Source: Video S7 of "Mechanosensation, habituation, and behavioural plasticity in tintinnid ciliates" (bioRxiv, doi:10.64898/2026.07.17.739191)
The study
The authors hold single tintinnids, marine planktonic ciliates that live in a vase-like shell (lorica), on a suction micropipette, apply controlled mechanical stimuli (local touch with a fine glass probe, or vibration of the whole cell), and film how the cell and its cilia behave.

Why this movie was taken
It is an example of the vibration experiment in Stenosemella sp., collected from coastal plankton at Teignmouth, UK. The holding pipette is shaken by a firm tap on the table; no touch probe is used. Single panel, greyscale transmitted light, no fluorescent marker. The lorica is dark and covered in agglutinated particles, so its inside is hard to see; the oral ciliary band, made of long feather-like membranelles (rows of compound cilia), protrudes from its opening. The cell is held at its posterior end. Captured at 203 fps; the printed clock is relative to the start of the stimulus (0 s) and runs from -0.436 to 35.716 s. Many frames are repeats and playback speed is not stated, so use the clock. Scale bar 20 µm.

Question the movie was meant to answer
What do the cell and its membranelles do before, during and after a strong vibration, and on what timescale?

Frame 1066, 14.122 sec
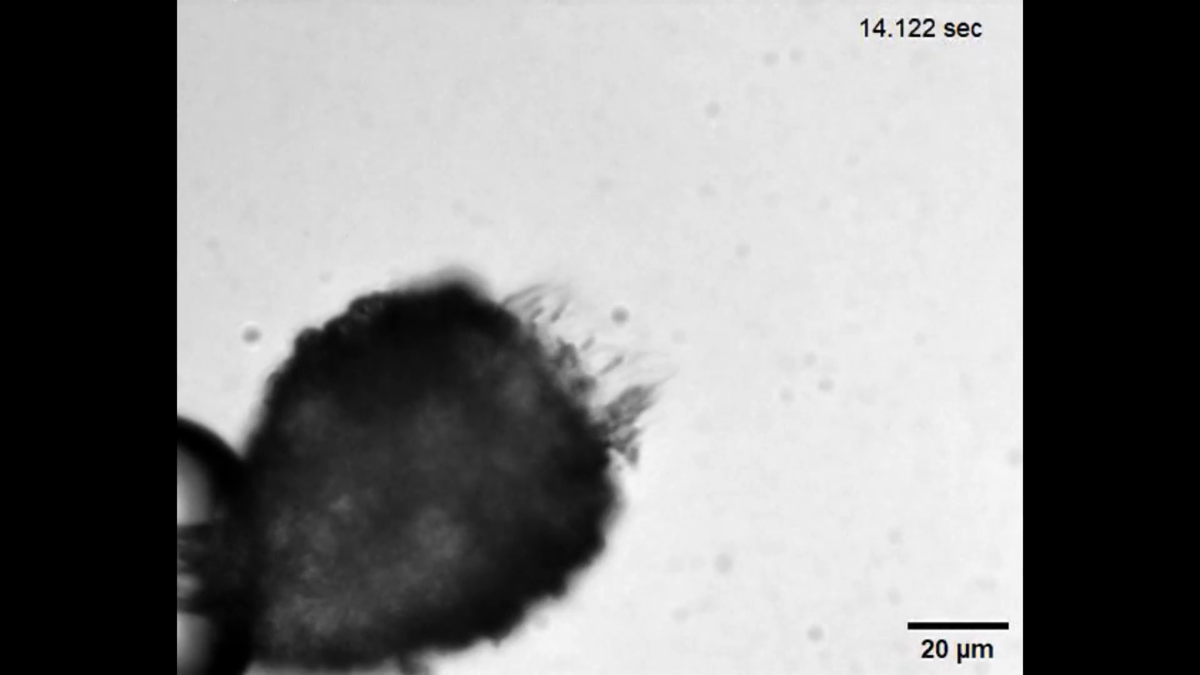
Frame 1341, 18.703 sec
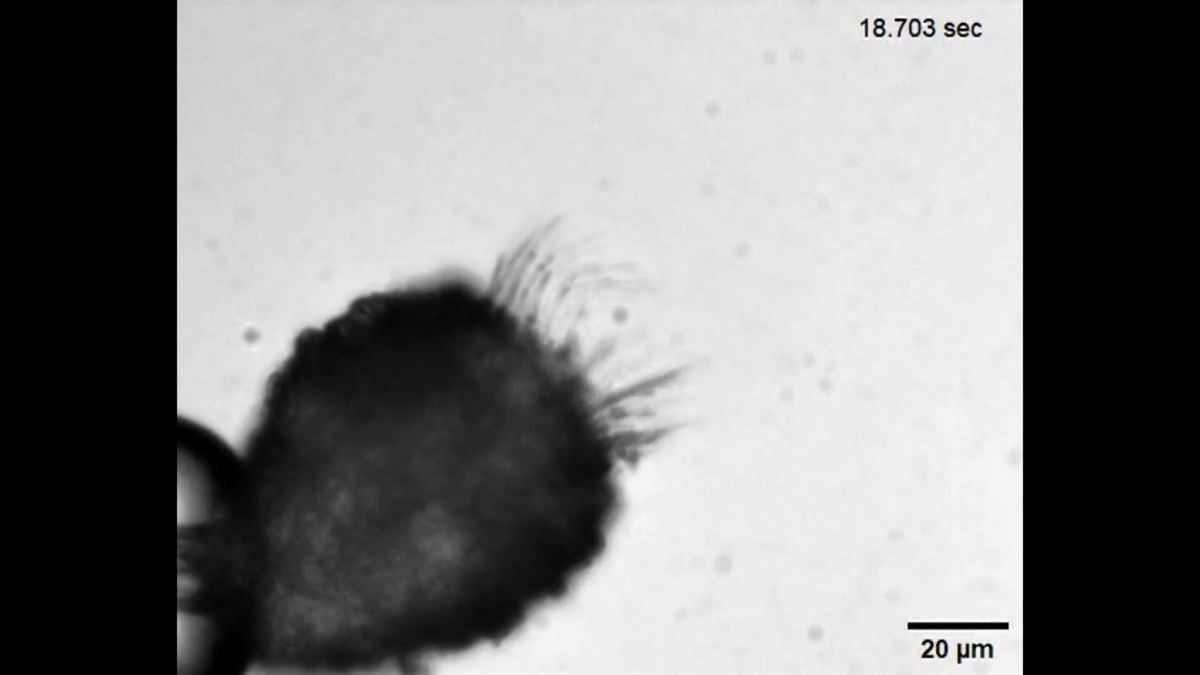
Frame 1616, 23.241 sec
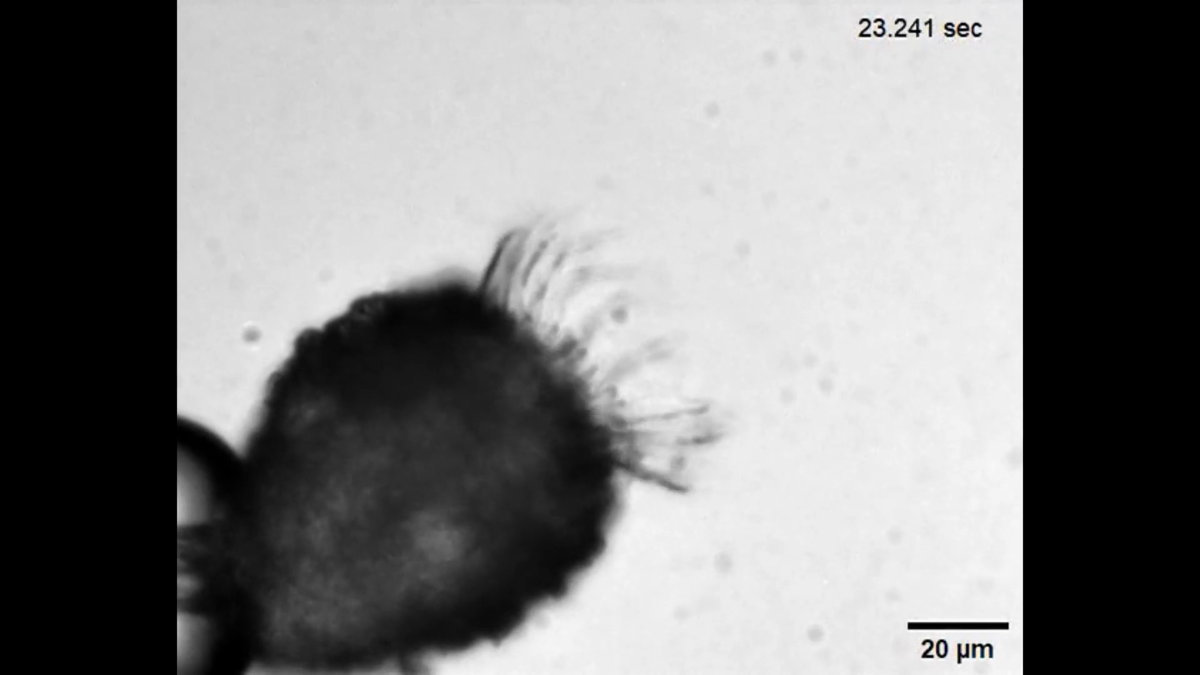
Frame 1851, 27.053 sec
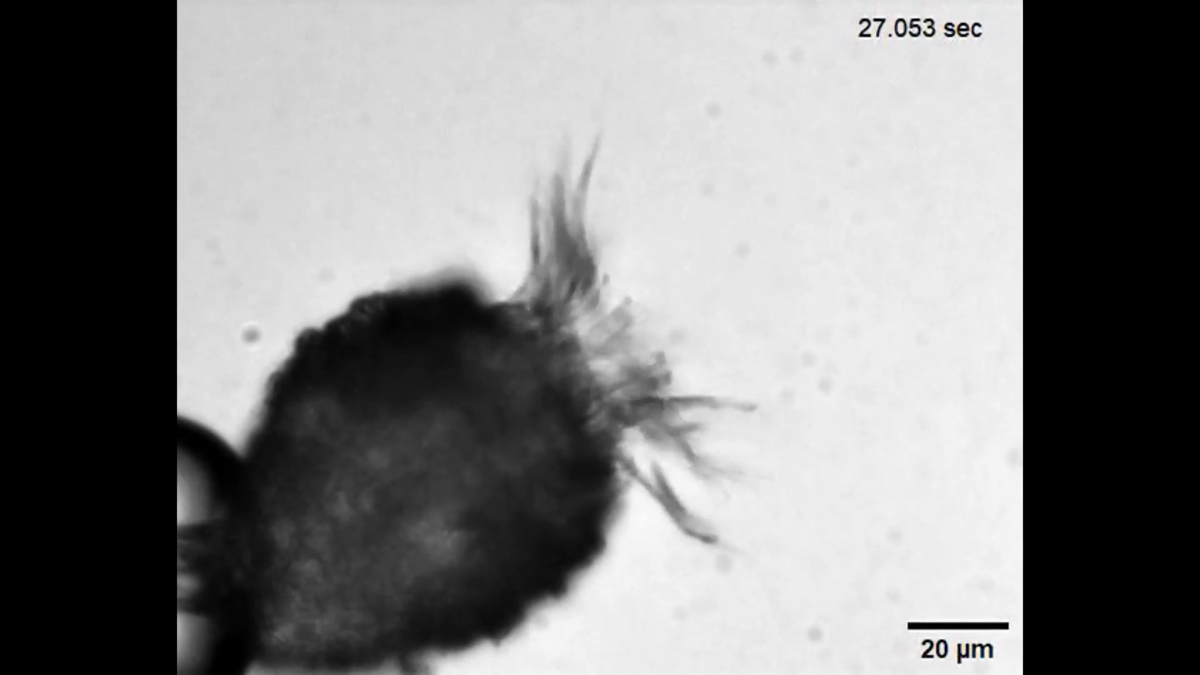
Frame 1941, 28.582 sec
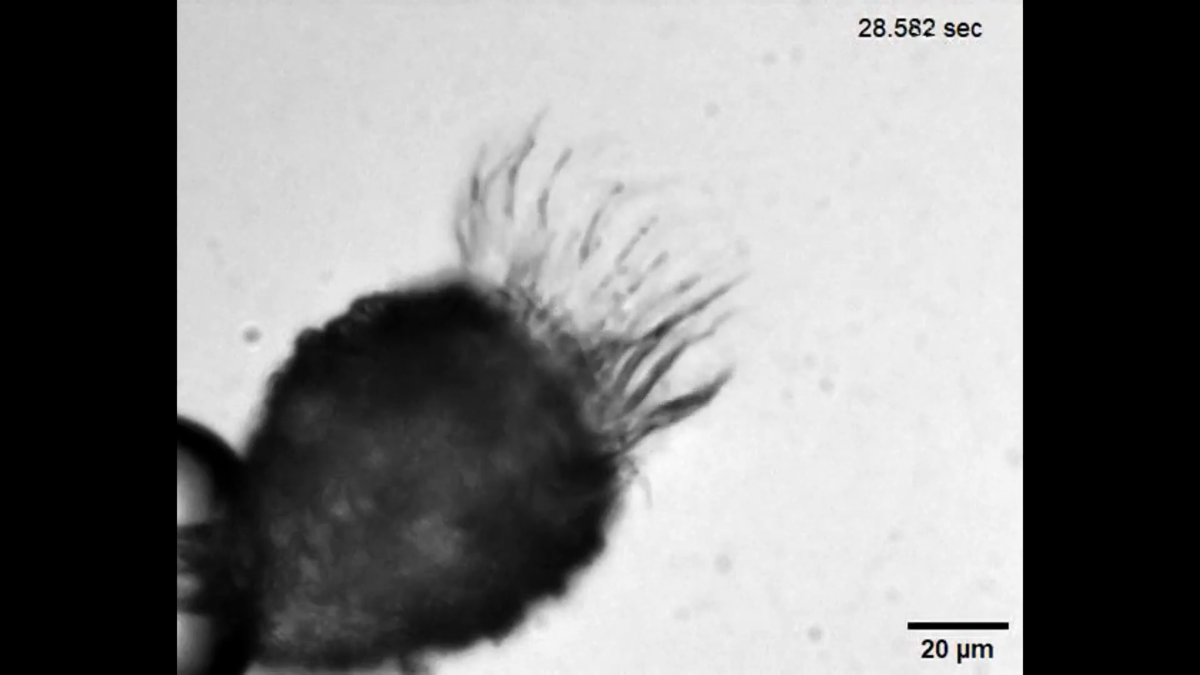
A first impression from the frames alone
Solitary slow bend waves cross an otherwise quiet ciliary band before continuous beating returns. The notes time single folds crossing the band at about 17.35-18.0, 18.7-19.3 and 21.6-22.75 s, at roughly 35-50 µm/s, with quiet pauses between. At 22.324 s (frame 1560) the three stages are visible at once: blades already re-erected and blurred on the starting side, a folded bundle in the middle, and straight blades still standing on the far side. Ciliary metachrony is normally studied in continuously beating bands. Here a single wave passes over near-resting membranelles, so neighbour coupling can be seen apart from continuous beating. Coupling could be hydrodynamic, steric, basal or by a travelling electrical or calcium signal; the movie does not decide.

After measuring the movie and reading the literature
Slow folds cross a ciliary band in recovery
In one shelled ciliate recovering after a tap made it hide, three of seven movements of its feather-like cilia were slow folds that crossed the visible side of the band in the same direction at roughly 35-55 micrometres per second, before continuous beating returned.

Cause is untested here: nothing in this movie can show whether neighbours, a basal link or a signal sets the order of the folds, and no second Stenosemella contraction was supplied.

What is seen is narrower but real. After the tap the cell vanishes into its shell, and blade tips reappear from about ten seconds. I found seven movement events before continuous motion. Three are folds crossing the visible band, at 17.3-18.0, 18.7-19.4 and 21.6-22.75 s, the reader's times. Lower blades bunch towards the upper end while upper blades still stand, and the blades are upright before and after. First-passage speeds are 42, 51 and 42 µm/s in one direction, holding within 34-61 µm/s across working thresholds and three band heights. After correction for seven events, two of the three pass (P 0.003, 0.001; the other 0.011).

Four events do not establish a full wave: two partial folds without robust direction, one nearly simultaneous movement, and one mid-band movement whose result depends on threshold. Two other speed measures were poorer: half-times gave 63-169 µm/s, and ridge tracking was inconclusive in two of three waves.

Stroboscopic aliasing of normal beating, about 31 Hz, is the obvious artefact. Printed-clock jitter (34-93 ms), low phase coherence in quiet windows and frame-to-frame continuity exclude continuous fast beating there; isolated brief strokes could be missed. Quiet means near-rest: image change rises from 1.5 to 5.0 through successive pauses, almost wave 1's 5.4, against 18.6 in beating. One quiet window drifts weakly the opposite way. The shell is steady to 0.05 px.

Two corrections to the first account: wave 3 starts at the lower end, with the blurred blades ahead of it, and its upper half changes nearly together. Return is fast in places, yet ordered in wave 2, so joint release is not a rule.

Ordered low-rate reactivation during recovery from arrest is my preferred inference. Rim release could explain the partial events; tilt could explain the simultaneous one.

Schmidingerella in S6 shows no crossing fold, 0 of 1. The paper reports arrest, re-emergence and slow recovery of beating; Figs 6, S7 and S8 show no order along this band. Emerging metachrony in regenerating Stentor is the nearest paper I opened. What is left as new is slow folds with near-rest between them, in one recovering tintinnid.

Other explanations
Aliased continuous fast beating (under 5%): printed-clock intervals jitter 34-93 ms; best phase coherence for 12-60 Hz in the three quiet windows is 0.72-0.81, near 15.1 Hz; image change is far below 18.6. Against me: wave 1's short window reaches 0.82 near 28.9 Hz, so clock evidence alone does not clear it; frame-to-frame continuity does. Isolated roughly 30 ms strokes between samples are not excluded.

All blades folding together by body retraction (about 5% for the three folds): upper blades stand while lower ones fold. Tilt or retraction may explain the 19.6 s event and the upper half of wave 3.

Passive release from the rim (about 15%): could explain the partial early events; not fold-and-return of already upright blades.

Travelling or cell-wide electrical/calcium signal setting the order (about 15%, may coexist): untested.

One wave circulating round the whole ring (about 10%): far side unseen; unequal intervals (about 1.4, 2.9 s) argue weakly against.

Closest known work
Nearest opened: PMC7017328 (keyword passages), Stentor oral membranelles in regeneration: coordination cannot be sustained along the band until a constant-speed metachronal wave emerges. Same: ciliate membranelle band gaining metachrony. Differs: hours of regrowth rather than seconds after arrest; no isolated slow fold in the passages read.
PMC5531833 (opened, keyword passages): Platynereis arrest and resumption of metachronal beating, calcium-linked. Differs: neuronal; the two bands resume within about 19 ms.
Not opened: PMC7384128 (Schmidingerella oral ultrastructure), PMC4528573 (Volvox metachronal waves).
Untested leads: single waves over resting ctenophore comb plates (memory); Favella bioelectricity, source ref. 52.
Left as new: slow folds separated by near-rest in one tintinnid recovering from contraction.

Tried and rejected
Withdrawn from my first version: 'always from the same end' (3 of 7 robustly), a 'significant' partial event, and 'joint release' as a rule. Quick joint return is seen over s = 60-210 px in wave 3 and 225-280 px in wave 2, but last-passage slopes disagree: about zero in wave 1 (rho 0.02), 78 µm/s in wave 2 (ordered, against joint return), 330 µm/s in wave 3. Retreat of partial folds: not significant.
Half-time speed mixes fold and return. Bundle ridge jumps between blades and was inconclusive. First clock reading failed, fixed and checked at 17.292, 18.703, 22.324 s. S2 wave speed: wavenumber near the search limit, not relied on. Lean map not used for numbers.

